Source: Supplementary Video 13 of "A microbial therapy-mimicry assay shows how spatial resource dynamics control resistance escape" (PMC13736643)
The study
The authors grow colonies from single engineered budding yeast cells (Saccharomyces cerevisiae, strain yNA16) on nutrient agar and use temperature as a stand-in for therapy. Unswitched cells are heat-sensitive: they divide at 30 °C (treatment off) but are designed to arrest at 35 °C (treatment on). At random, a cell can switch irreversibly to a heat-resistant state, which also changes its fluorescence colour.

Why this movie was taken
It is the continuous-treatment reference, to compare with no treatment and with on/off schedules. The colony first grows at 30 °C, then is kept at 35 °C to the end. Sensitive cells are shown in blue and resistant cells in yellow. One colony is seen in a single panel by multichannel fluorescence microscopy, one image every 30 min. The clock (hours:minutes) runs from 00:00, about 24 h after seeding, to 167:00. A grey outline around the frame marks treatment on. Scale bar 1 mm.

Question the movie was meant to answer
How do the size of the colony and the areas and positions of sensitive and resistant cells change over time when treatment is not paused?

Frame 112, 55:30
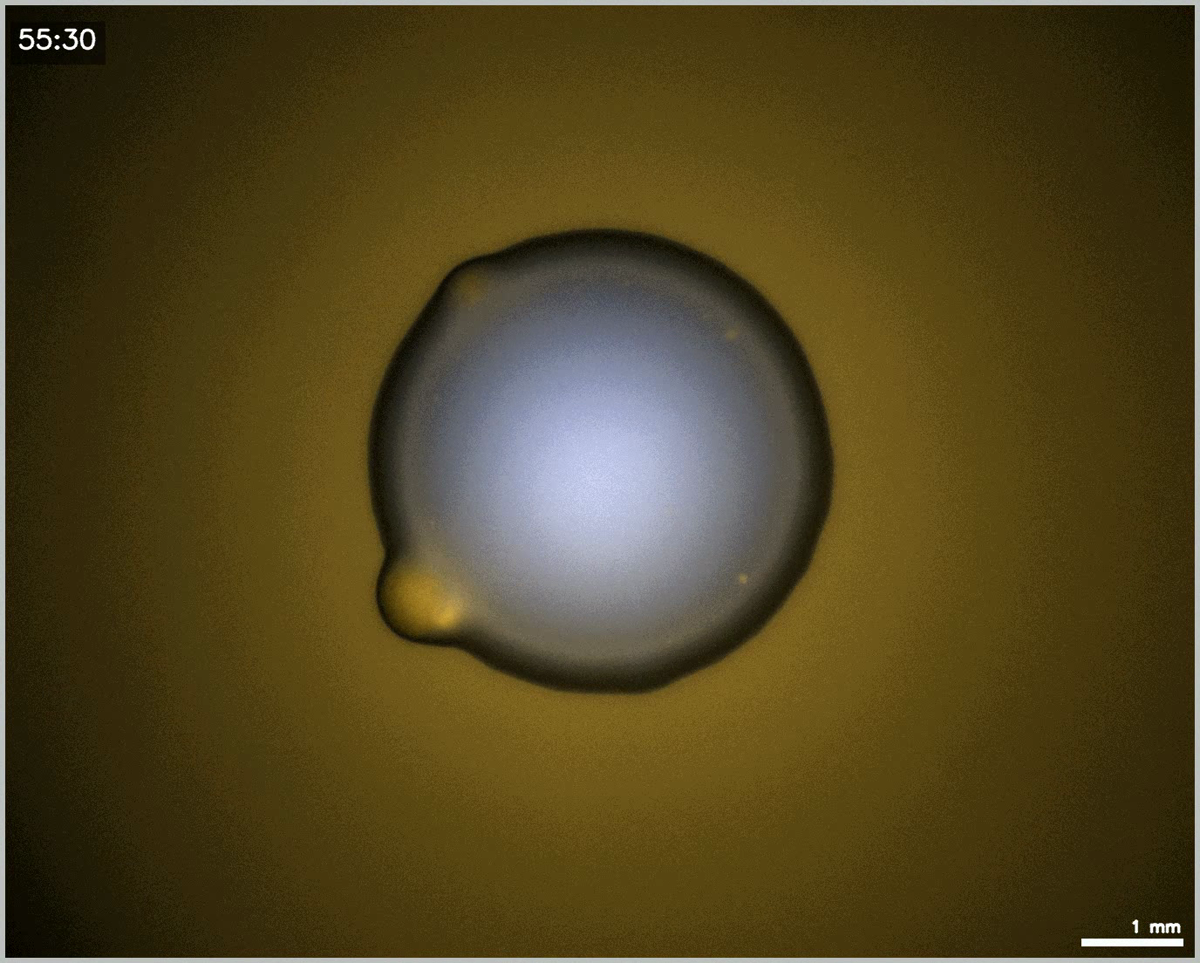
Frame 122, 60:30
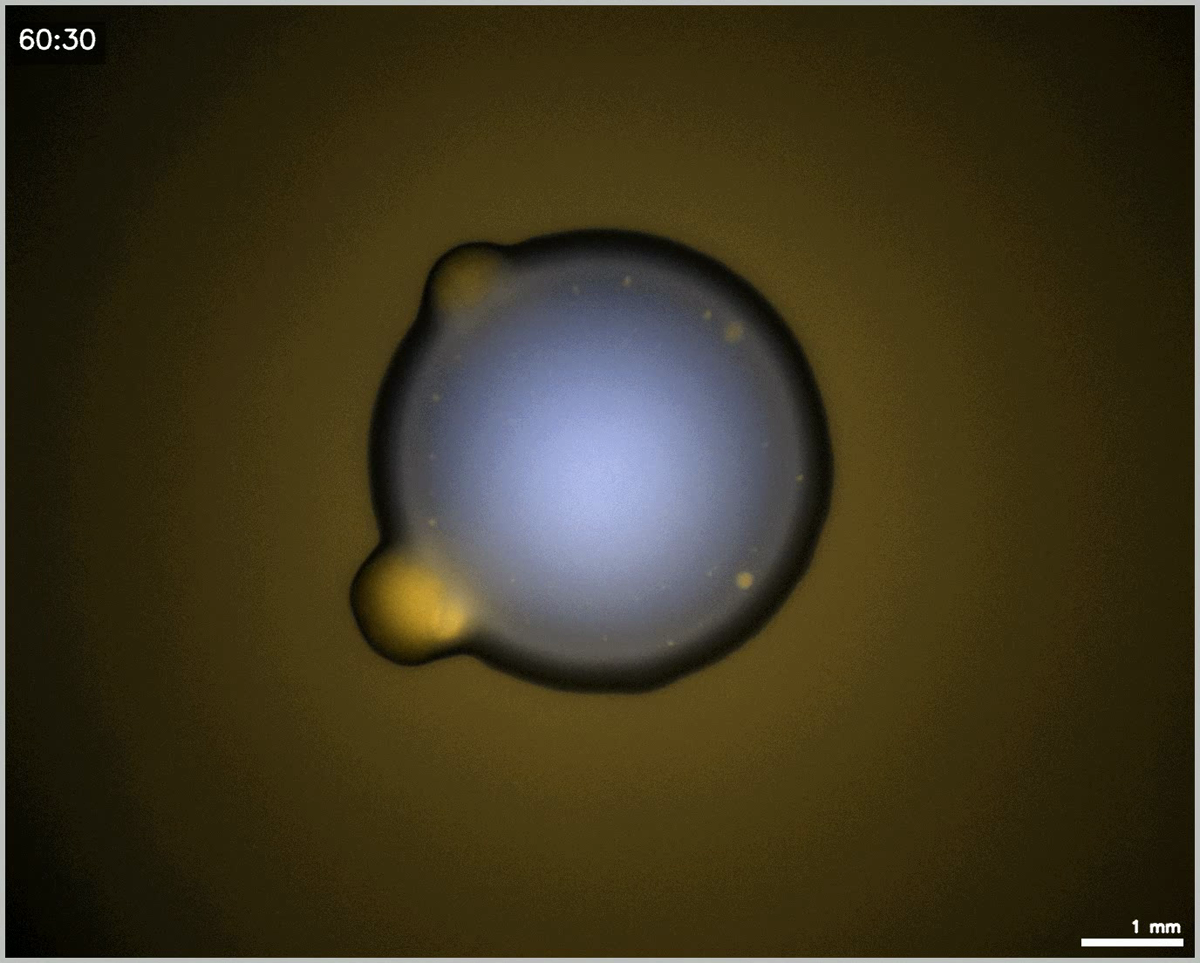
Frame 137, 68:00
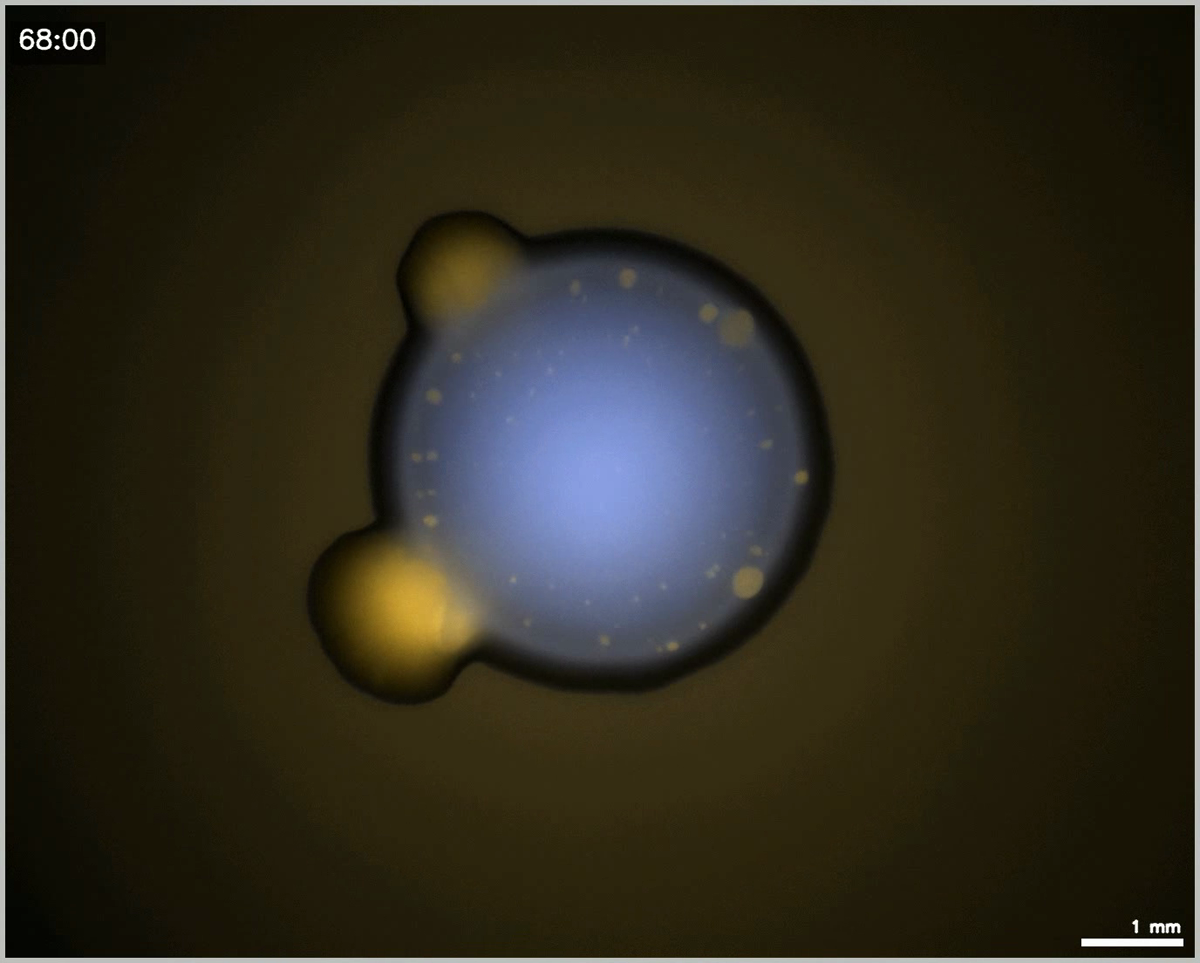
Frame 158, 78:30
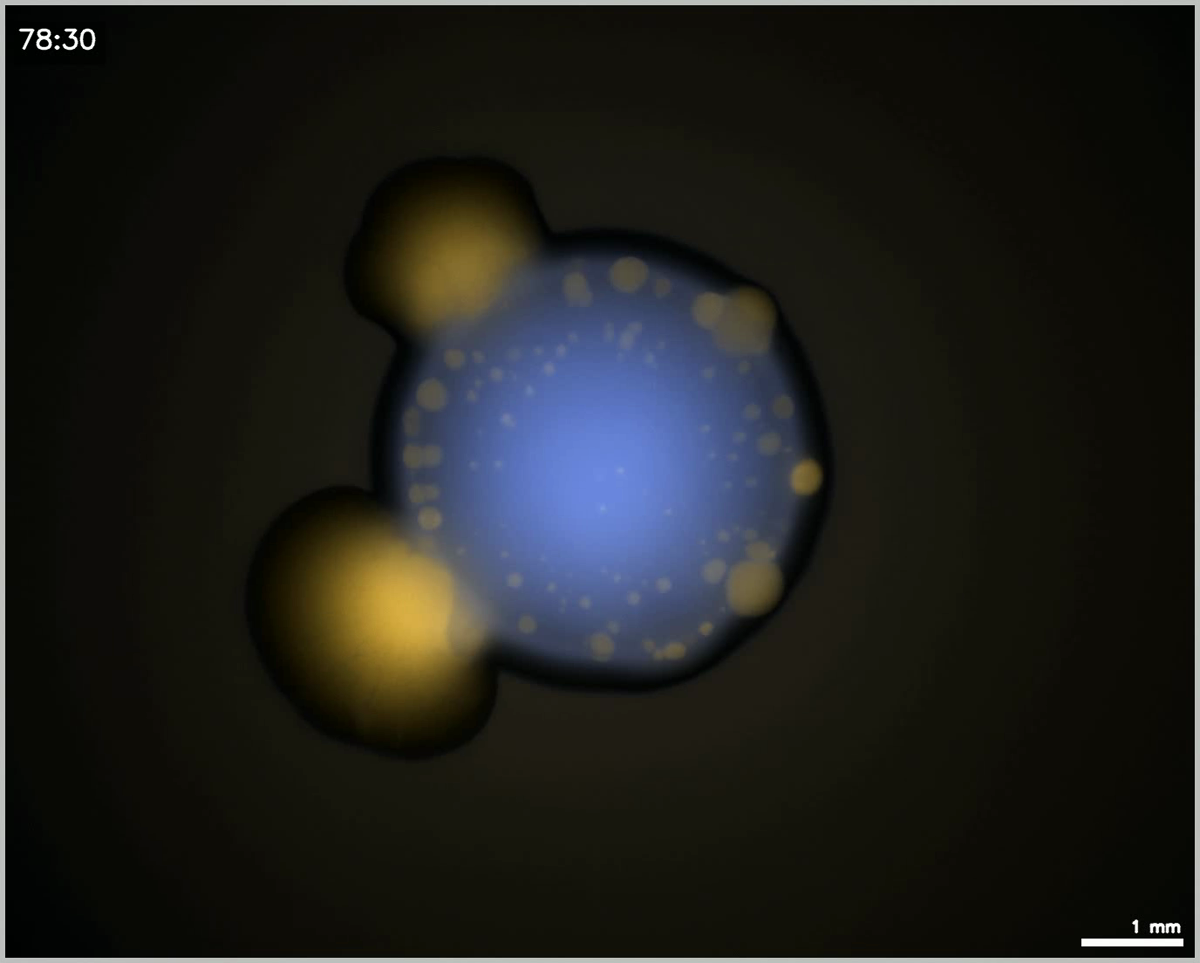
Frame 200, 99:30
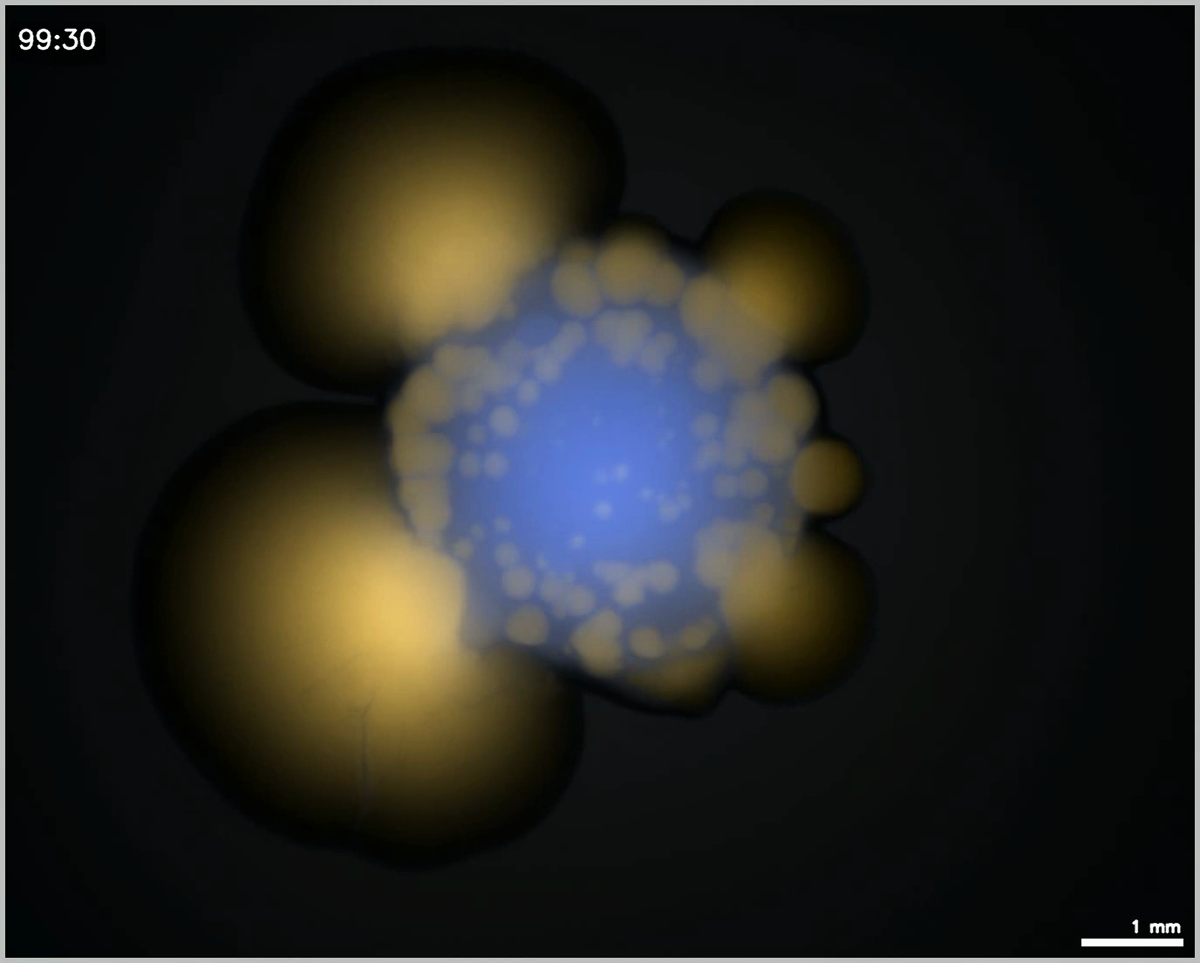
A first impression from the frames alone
Resistant foci are round, not radial sectors, and similar in size at a given radius, suggesting they started late or were hidden until arrest. Seen: the foci emerge as compact discs that hold their places. Foci at the same distance from the centre are mostly alike in size, large near the old rim and pinpoint inside, and no wedge or radial streak runs from the interior to the rim. Established: a neutral cell that switches at an expanding front normally leaves a radial sector, and random switching over many generations gives a broad spread of clone sizes. Inference: most visible founders switched near or after heat onset, switched behind the front, or were at a disadvantage at 30 °C and fell off the front before making sectors. A common release from competition when neighbours arrested would also give similar sizes. Low agar contrast before about 55:00 could hide faint sectors, but early sectors should still be visible later as elongated territories.

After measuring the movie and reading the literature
Round resistant spots do not date the switch
In two of two continuously heated yeast colonies the heat-resistant spots inside the arrested mass are round and larger toward the rim, most likely because small trapped clones resume growth there sooner and faster, so their shape and size do not tell when the cells switched.

First, what could not be tested: no founder cell can be followed from before heat to a visible focus, and nutrients were not measured. Switching time therefore stays open, and the cause of release is inferred.

The first reader saw round resistant discs of similar size at each radius and no radial sectors, and inferred late switching, switching behind the front, or a growth cost before heat.

The shape claim holds in 2 of 2 continuously heated colonies: 40 of 50 and 32 of 44 measured foci have aspect ratios of at most 1.3, and diameter rises with radius (Spearman 0.83 and 0.71). No resistant sector was seen in either. The size claim holds loosely: CV is 0.2-0.3 in middle bands but 0.51 near the rim, from 135 to 574 um, with the largest merged foci left out; the smallest foci sit near the resolution limit.

The inference about timing does not follow. Foci in the outermost band grow faster and reach 130 um at about 66 h, against 80-84 h at mid-radius and later in the centre. Size at one time thus mixes when and how fast clones grow at that radius with whatever they were before. Against a simple wave of release, rates vary 17-35% within a band, mid-radius bands show no order, and a cruder first tracking found little relation. Roundness is also a weak clue: in the one untreated colony no sector forms, and beyond 3 mm 11 of 12 specks are radially oriented, though only 7 of 14 just inside. That streaks become discs on release is inference. Stacked signal at later focus positions is no higher than controls until 49.5-55 h, so pre-heat founders were not shown.

The source paper reports most of the account: clones confined in the bulk, detection time tied to distance from the front, nutrient re-entry proposed as the gate, growth-coupled mutation in its model, and neutral expansion at 30 C, which argues against a cost. Earlier work supplies the rest: most clones are born behind the front and stay small; trapped bubbles outnumber sectors, and drugs can release them.

Birth at or behind the front with later release is thus best supported (80%); a cost is unlikely; switching in arrested cells is untested and unlikely (8-10%). What is left as new, roundness and size spread in two colonies, does not decide between hypotheses. Low interest.

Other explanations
1. Founders switched only after heat onset in arrested cells (about 10%). For: no detectable pre-heat signal at 0 of 12 and 0 of 20 testable focus positions (14-17.5 h), a null at the noise floor. Against: mutation is growth-coupled in the paper's account; a colour-switch yeast strain in related work switches only at division; the untreated colony has specks without heat. Switching in still-dividing cells during the roughly 12 h treatment on-delay, while the colony grows from 1.72 to about 2.3 mm, belongs to the main explanation for the outermost foci.
2. Resistant cells at a disadvantage at 30 C (about 5%). Against: the authors report neutral expansion at 30 C, with sector angles and mixed colonies (ED Fig. 1 caption, Methods, reply to reviewers). I did not see the ED Fig. 1 data, and a small cost is not excluded.
3. Resistant sectors hidden by agar fluorescence (about 5%). Against: sectors would remain later as long territories; none in 2 of 2 continuous colonies. For: contrast was too low before about 50 h to see single foci. The radial lines in Video 2 are blue and dark in yellow, so not resistant sectors.
4. Optical contribution, not exclusive: a 70-85 um floor makes the innermost foci look alike; it does not explain discs of 200-570 um.

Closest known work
Nearest: PMC5059437 (Fusco 2016, passages read): yeast colonies with an irreversible Cre colour switch give elongated 'bubbles' trapped in non-growing bulk and only rarely sectors; drugs can competitively release mutant clones. Same: no sectors, release of encased clones. Differs: here release is filmed and foci end as discs graded by radius.
PMC10089160 (Schreck 2023, passages read): most clones are born behind the front, leave the growth layer quickly and stay below about 100 cells. Same: missing sectors need no cost. Differs: no treatment.
PMC9789051 (Aif 2022, passages read): related yeast synthetic-mutation system, growth domes after hygromycin. Differs: slower-growing resistant clones.
PMC13736643 (source): the release mechanism itself.
Left as new: only the measured roundness and the size spread at fixed radius in two colonies, which do not separate the hypotheses.

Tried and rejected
First rim circle was off by about 20 px (residual sd 14.7 px); redone. First diameter tracks, without a time window, gave impossible onsets and little time-radius relation; replaced by 66-95 h fits, which keep only fits with rate >0.8 um/h. Neighbouring foci as fragments of one radial streak: close pairs not radially aligned (11 radial against 10.8 expected, p=0.51; replicate 4 against 8.0, p=0.96). Radial bias of the few elongated foci (8 of 10 within 30 degrees) did not repeat (3 of 12). Search for pre-release signal: nothing in the stacks before 49.5 h; a few specks seen by eye in the 28.5-37 h averages were not pursued as founders. The suggested simulations with pre-heat, post-heat or costly switching were not run.

